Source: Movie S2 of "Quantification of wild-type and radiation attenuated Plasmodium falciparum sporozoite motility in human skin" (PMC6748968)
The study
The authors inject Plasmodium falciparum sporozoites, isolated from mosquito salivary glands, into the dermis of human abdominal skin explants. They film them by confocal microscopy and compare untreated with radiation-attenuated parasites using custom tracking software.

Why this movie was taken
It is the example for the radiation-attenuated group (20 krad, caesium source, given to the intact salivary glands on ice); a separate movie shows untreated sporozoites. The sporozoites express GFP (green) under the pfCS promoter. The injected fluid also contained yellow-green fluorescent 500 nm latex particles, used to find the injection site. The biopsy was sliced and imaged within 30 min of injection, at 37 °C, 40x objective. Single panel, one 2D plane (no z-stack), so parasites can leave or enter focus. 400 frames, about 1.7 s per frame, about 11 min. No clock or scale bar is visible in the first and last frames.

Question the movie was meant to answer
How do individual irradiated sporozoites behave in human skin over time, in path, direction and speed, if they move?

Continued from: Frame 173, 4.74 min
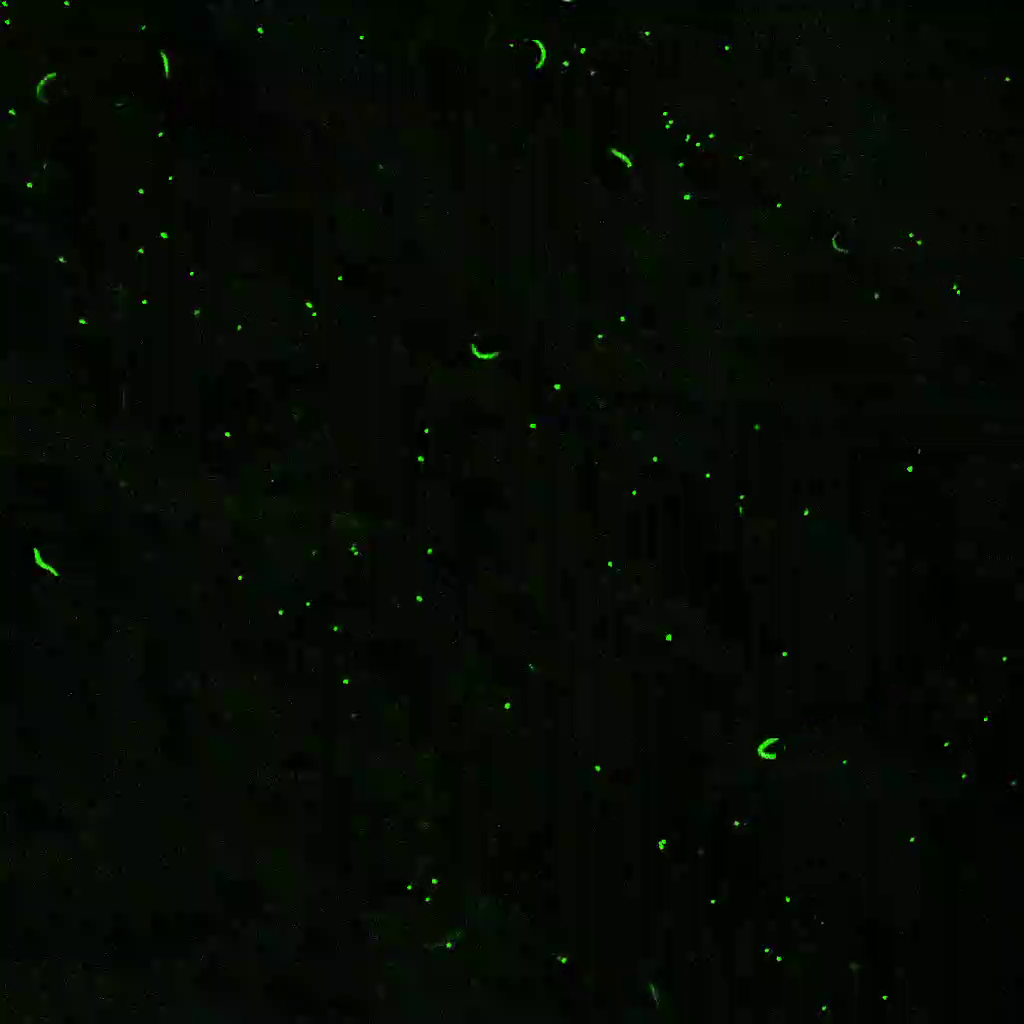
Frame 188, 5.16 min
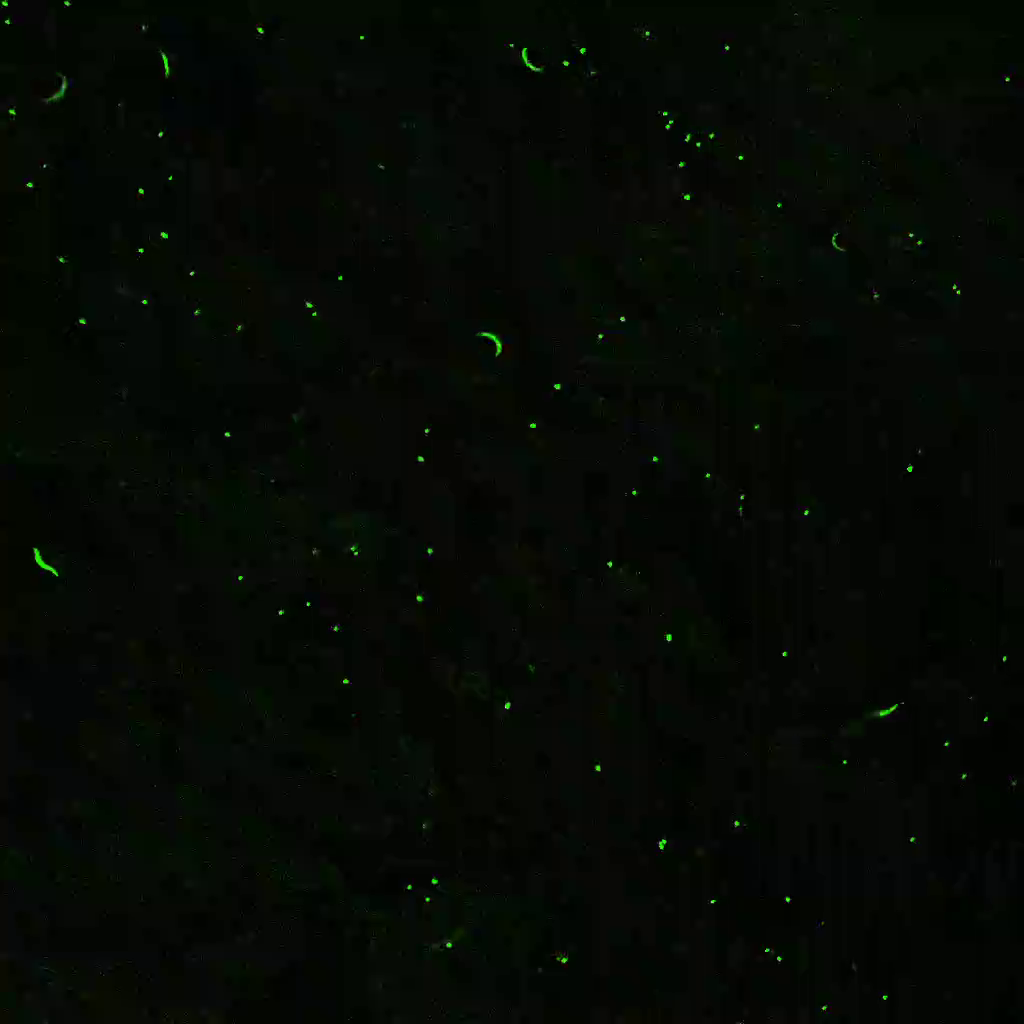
The hairpin completes, and the irradiated traveller leaves back toward the side it came from, so the fold was a change of course rather than the end of its run. Its rear follows the front round a tight U within a few seconds. The cell then opens into a shallow arc bent the opposite way, matching the clockwise curvature of the circlers, as expected if an obstacle imposed the anticlockwise turn and the flexible body sprang back afterward. It advances slowly, fades from the front, then sharpens about two body lengths farther on, so it probably dipped through the plane while gliding at normal speed.

The sporozoite below the upper circler also curls into a hook, straightens and shrinks from view, probably turning back and diving.

The central crescent nearly stalls for about 10 s, then sweeps on, completing just over half a clockwise turn. Both upper circlers make nearly one and a half, so the upper-left one's slowdown was temporary. The held cells stay put.

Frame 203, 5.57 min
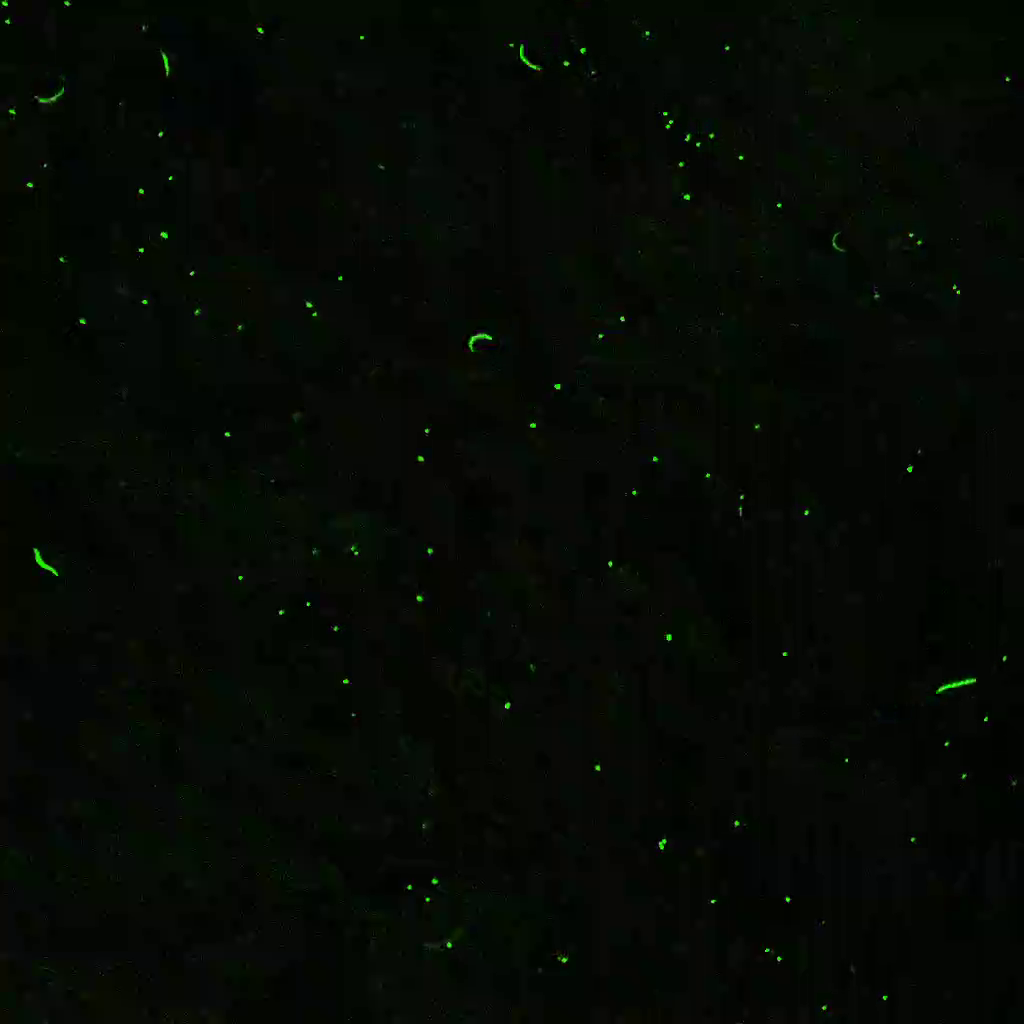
The irradiated traveller regains speed after its hairpin, so the turn cost it time but not its motor. Over the first 8 s it gains only about a quarter of a body length. As its blurred rear comes into focus, it picks up to roughly 1-1.3 µm/s on the assumed cell length, covering about two body lengths in 25 s. My suggestion that it was already gliding at normal speed was therefore too generous. Its body flexes gently one way and then the other as it advances toward the field edge, probably fitting a winding gap in the collagen.

The circler nearest the upper edge makes one clockwise loop in about 25 s, slower than its usual 16-18 s but without a clear stop. The upper-left one completes slightly more than one. The central crescent moves unevenly: it slows midway, then sweeps on to about three-quarters of a turn. Local drag or grip could explain these differences; a general decline is not evident.

The parasite near the side edge and the two long-held cells stay put, while the sporozoite at the upper edge dips briefly into view again.

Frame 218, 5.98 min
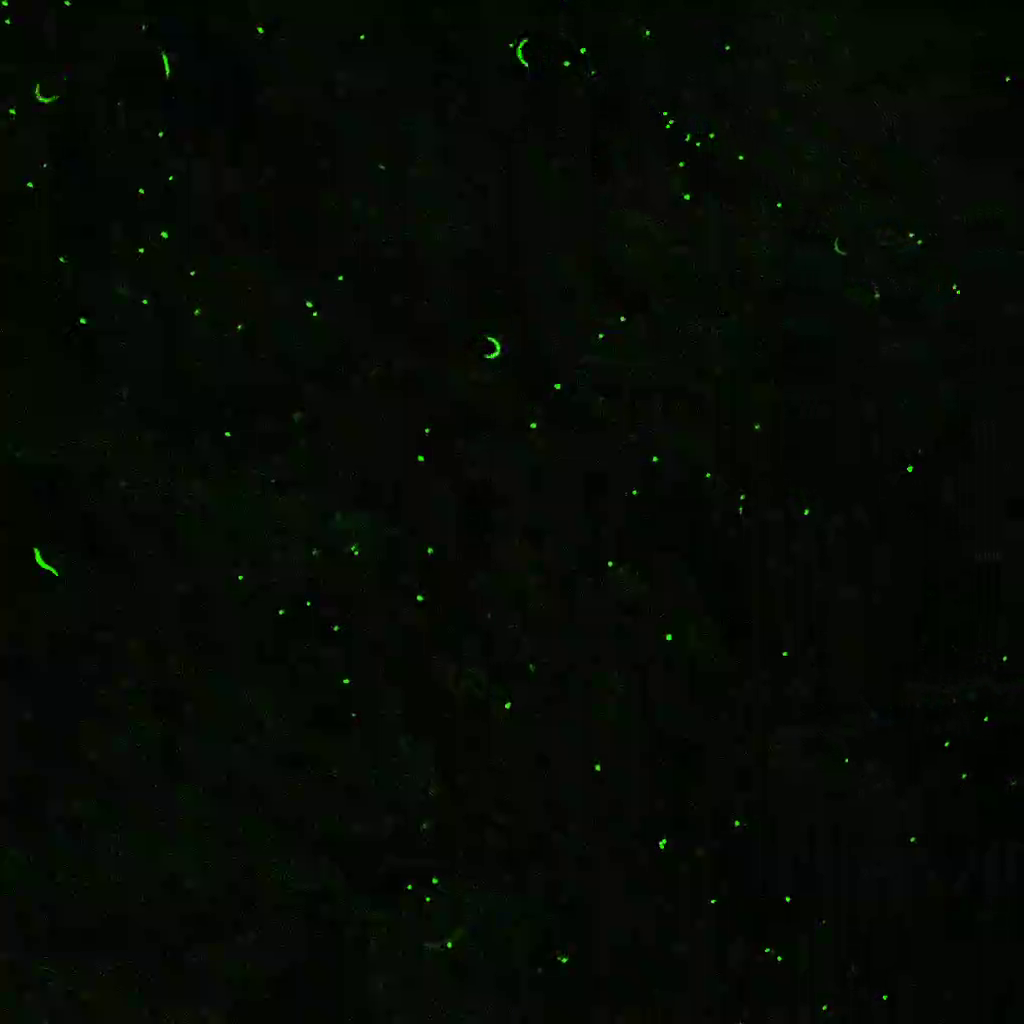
The irradiated traveller is back at full gliding speed, so the slow spell after its hairpin was reversible. It covers about 1.8 body lengths in 8 s, near 2 µm/s on the assumed cell length. With its front already past the field edge, its rear then almost stops for about 5 s, creeps on and leaves view. Whatever checked it lay outside the image, perhaps a tight gap or a bend in the matrix. With its exit, the visible movement is almost all circling.

The two upper circlers each complete slightly more than one clockwise loop in 25 s. For the upper-left one that is its usual pace. The one nearest the upper edge stays slow, about 23 s per turn against 16-18 s in the first few minutes, so its slowing is no longer a single hesitation; more drag, weaker grip or a weaker motor would fit. The central crescent starts quickly, then creeps, covering only a little over a third of a turn, so it remains the intermittent one.

A curved sporozoite again dips into view at the upper edge, as it has about every 30-45 s, always crossing the same way, so it is most likely a fourth clockwise circler centred outside the field. The far-side held crescent dims and slips slightly along its curve, probably tilting; the other held cell and the bent parasite near the side edge stay put.

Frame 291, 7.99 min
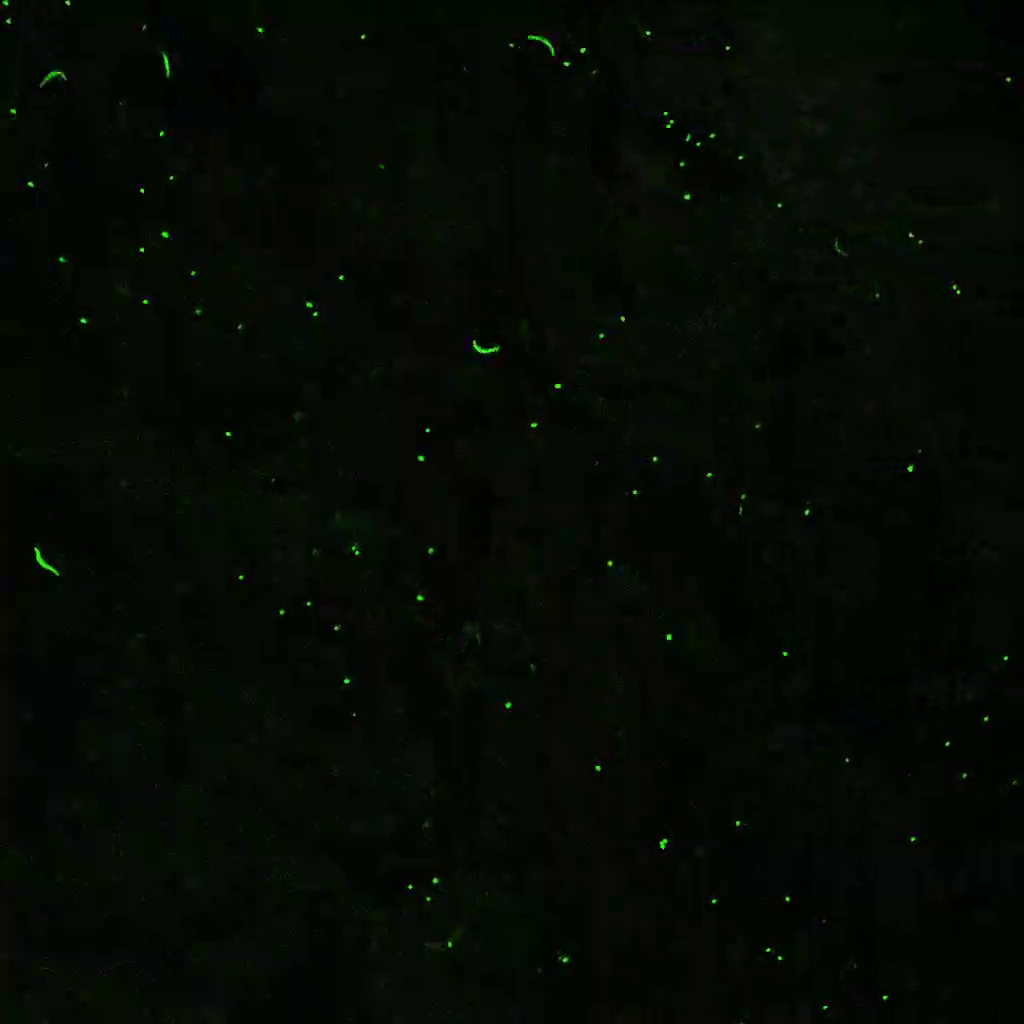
After eight minutes the irradiated sporozoites still circle in nearly the same places, so their propulsion has lasted, though not equally. The upper-left circler makes about two clockwise loops in the last 36 s, a pace within its usual range. The one nearest the upper edge now mostly takes 20-30 s per turn, against 16-18 s early on, with an orbit of nearly unchanged size. It has therefore slowed lastingly, from more drag, weaker grip or a weaker motor. The central crescent sweeps a full loop in about 30 s, as fast as its best earlier turns, so its stalls remain reversible.

Fast travellers still pass. Around 6.9 min one enters beside the upper-left circler, bends, straightens and leaves at roughly 2 µm/s on the assumed cell length, while the circler keeps its orbit.

Below the central crescent a blurred sporozoite glides into focus and curls clockwise through most of a tight turn, folded into a U for about 10 s. It then opens into a rod and heads off, probably having rounded an obstacle. Later it lies sinuous and creeps less than one body length, until its leading end bends aside anticlockwise, the body shortens to a stub and blurs away within about 10 s, probably diving.

The upper-edge circler keeps dipping into view. The two held cells and the bent one near the side edge remain put.

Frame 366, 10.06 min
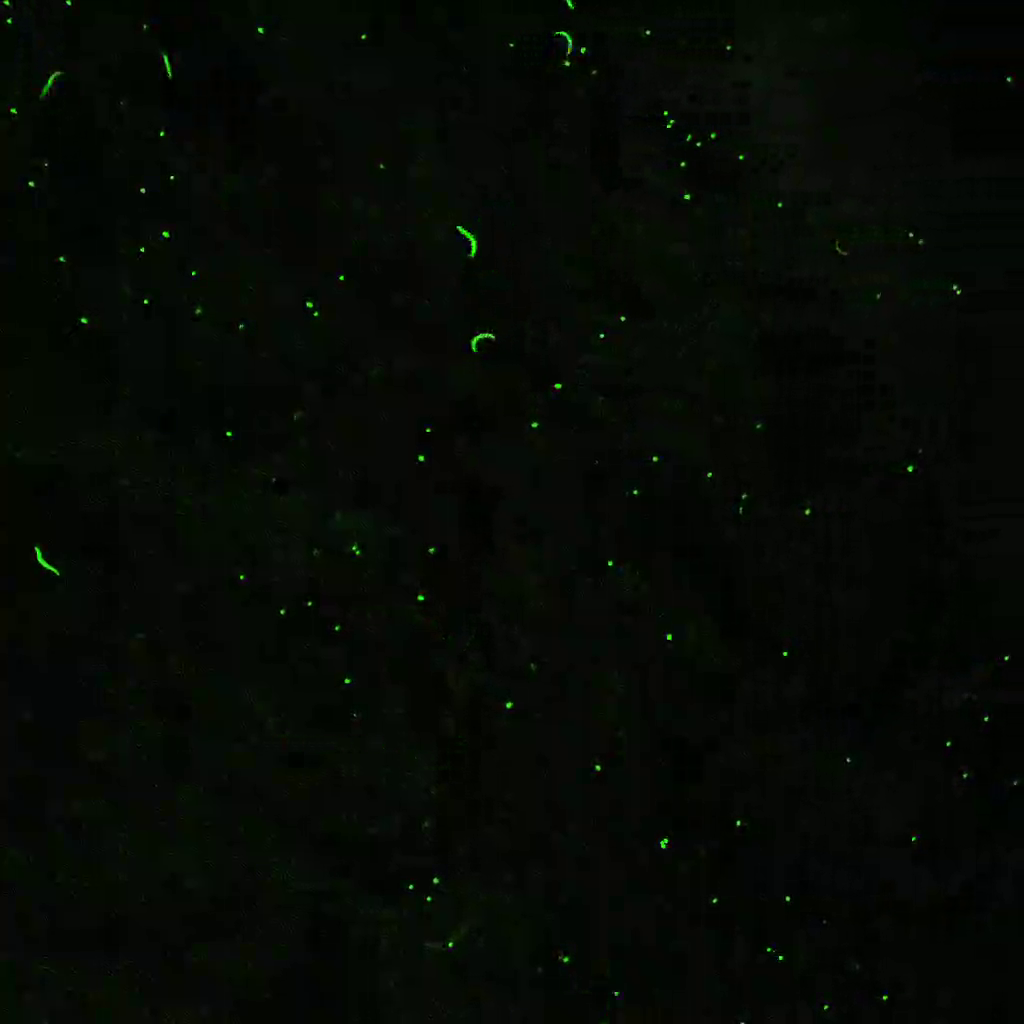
Ten minutes in, irradiated sporozoites still propel and steer, although the circlers spend more time slowed. In the last 36 s the two upper ones each make only a little over one clockwise loop, each creeping for about 10-15 s before resuming. The one nearest the upper edge also no longer stays on its original orbit, which has shifted by roughly three-quarters of a body length over about 1.5 min, as if it is slipping from whatever confined it. Changing grip or local drag would explain the pauses; fatigue or ageing of the explant is harder to dismiss. The central crescent covers about four-fifths of a turn, within its usual slow range.

Above it another sporozoite rises into focus at about 8.3 min, waits some 20 s, then glides off and turns back through a clockwise hairpin. It creeps and makes a second clockwise U-turn at roughly 1 µm/s on the assumed cell length. Its body briefly turns S-shaped and bends the other way afterward, probably flexed by matrix or rolling, but both full turns share one sense.

In the lower dermis a blurred streak sharpens into a straight glider, advances about 3.5 body lengths in bursts, halts for about 10 s, then turns aside and disappears. A hooked cell is visible for under a minute below the upper-left circler. The held cells stay put.

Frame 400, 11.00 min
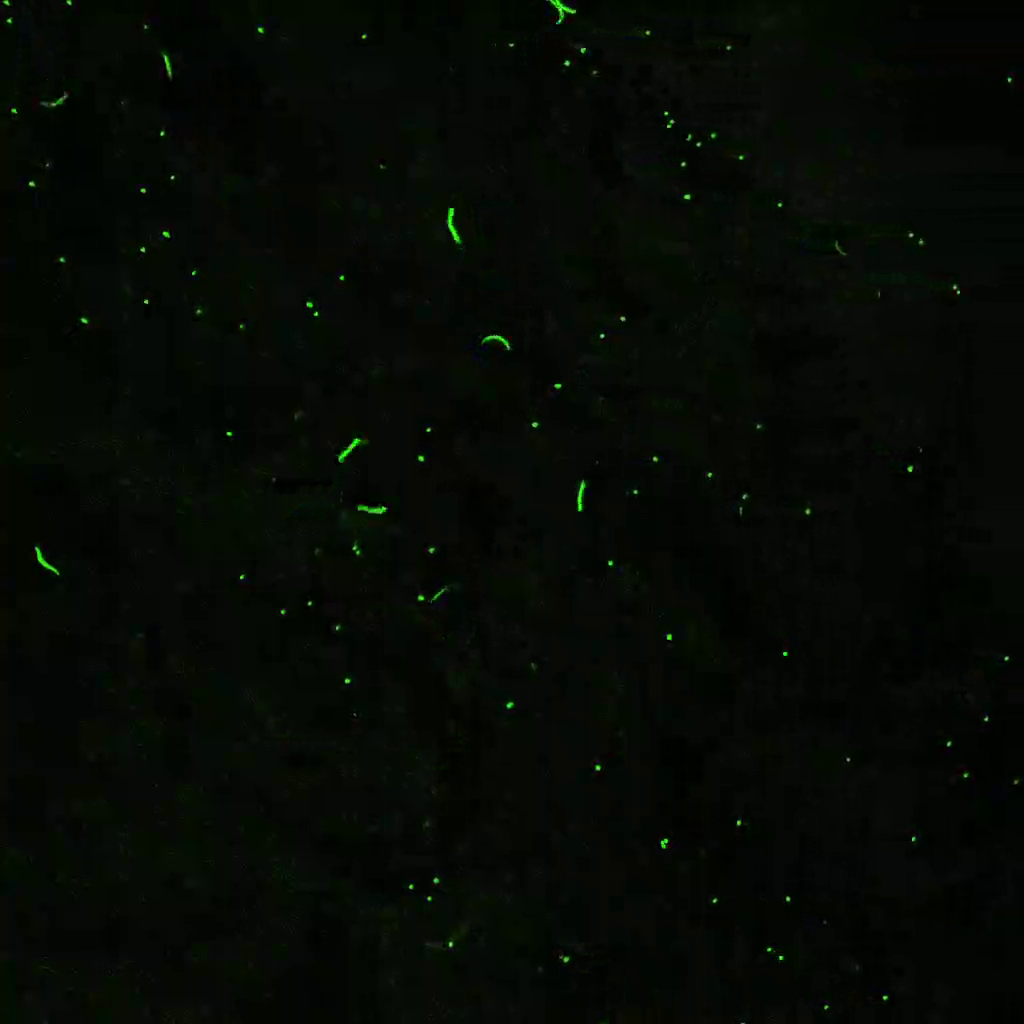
At eleven minutes the irradiated sporozoites are still gliding, turning and entering the plane. The clearest change is that a long-term circler escapes. The one nearest the upper edge, after some 30 loops, leaves its already shifted orbit, straightens slightly and glides nearly one body length toward the field edge. There it makes about one slow clockwise loop, then overlaps the fourth circler at the edge. It starts leaving before the two meet, so contact did not trigger it; a gap in the matrix or changed grip could have.

The upper-left circler resumes steady clockwise looping at about 22 s per turn, so its pause was reversible. The central crescent completes just over one loop, then slows.

The parasite above the central crescent hooks clockwise, glides straight at roughly 1 µm/s on the assumed cell length, then hooks clockwise again and heads back. It probably shuttles in a confined space, using its preferred curvature to turn.

Farther down, a newcomer doubles back clockwise and zigzags over about 2.4 body lengths in the last 23 s, perhaps around collagen. Two more reach full length from dots within 5-8 s, probably levelling into focus; one lies near the newcomer's earlier track and may share its gap. A third shows only a short, blurred, motionless profile. The long-held cells stay put, so motility varies between cells but is not abolished.

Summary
Irradiated *P. falciparum* sporozoites kept propelling themselves through human dermis for 11 min. Known actin-myosin gliding, a flexible crescent-shaped body and local matrix can together account for their paths. By 0.30 min several were gliding while the latex particles stayed still, ruling out tissue drift. Three parasites circled clockwise on small orbits, and a fourth, centred outside the field, dipped past the upper edge about every 30-45 s. The upper-left one made about 31 loops, usually 16-25 s each, with a few stalls. The one nearest the upper edge slowed from about 16-18 s to 20-27 s per loop, its orbit shifted after about 8.5 min, and it left that orbit after 10 min. The central crescent made about 17.5 loops on a fixed orbit, averaging 37 s (range about 25-50 s), its last two among the slowest.

Travellers covered ground at about 1-2 µm/s, briefly up to 2.5-3 µm/s (assuming 10-12 µm cells), slowed at bends and made hairpin turns (1.85, 4.74-5.16, about 9.3 min). Most losses were probably exits from the focal plane or field. Circling dominated for under a minute after 5.98 min; newcomers then kept arriving. Two parasites stayed almost held throughout, one creeping about a quarter of its length near 4.6 min; a third, near the side edge, was unmoved from about 4.4 min.

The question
The movie answers this partly. Irradiated sporozoites clearly move in human skin, but differently from cell to cell: some circle locally, some travel, and others hardly move. Speed ranges from zero to 2.5-3 µm/s and can change within one cell. The central crescent at 0.00, 1.43, 3.09, 5.16 and 11.00 min shows persistent circling. The lower-left cell from 2.67 to 3.50 min shows travel, and the side-edge cell at 5.16 and 11.00 min shows immobility. For comparison, untreated *P. falciparum* averaged about 1.5 µm/s in mouse skin (PMC8033530).

Speeds are estimates without a scale bar, and one plane misses depth and breaks identities. The untreated example movie also holds travellers and nearly still cells, with no sustained in-plane circler found. One field each cannot assign that difference to irradiation.

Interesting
1. The central crescent orbits one site at just over half its neighbours' loop rate. Local matrix may confine and drag on it, or its own motor may be weaker. The persistence is certain, the cause is not. Imaging collagen in 3D, then releasing the cell with local collagenase or laser cutting, would test confinement.

2. All four circlers turn clockwise, and so do most later U-turns, while the two earlier hairpins ran anticlockwise. This suggests that built-in chirality governs circling and obstacles can override it. On glass most sporozoites are described as circling counterclockwise (PMC12606807), but the sense seen depends on the side viewed. Confidence is moderate, since few cells were followed. Fast 3D tracking with collagen imaging, and the same parasites in an isotropic gel, would separate chirality from guidance.

3. A circler can escape. The one nearest the upper edge circled one site for about 8.5 min, drifted, then glided nearly a body length away and looped again, meeting the edge circler only afterward. The escape itself is clear; why it came after some 30 loops is not. Volumetric imaging with labelled collagen would show whether the matrix or the cell's grip changed first.

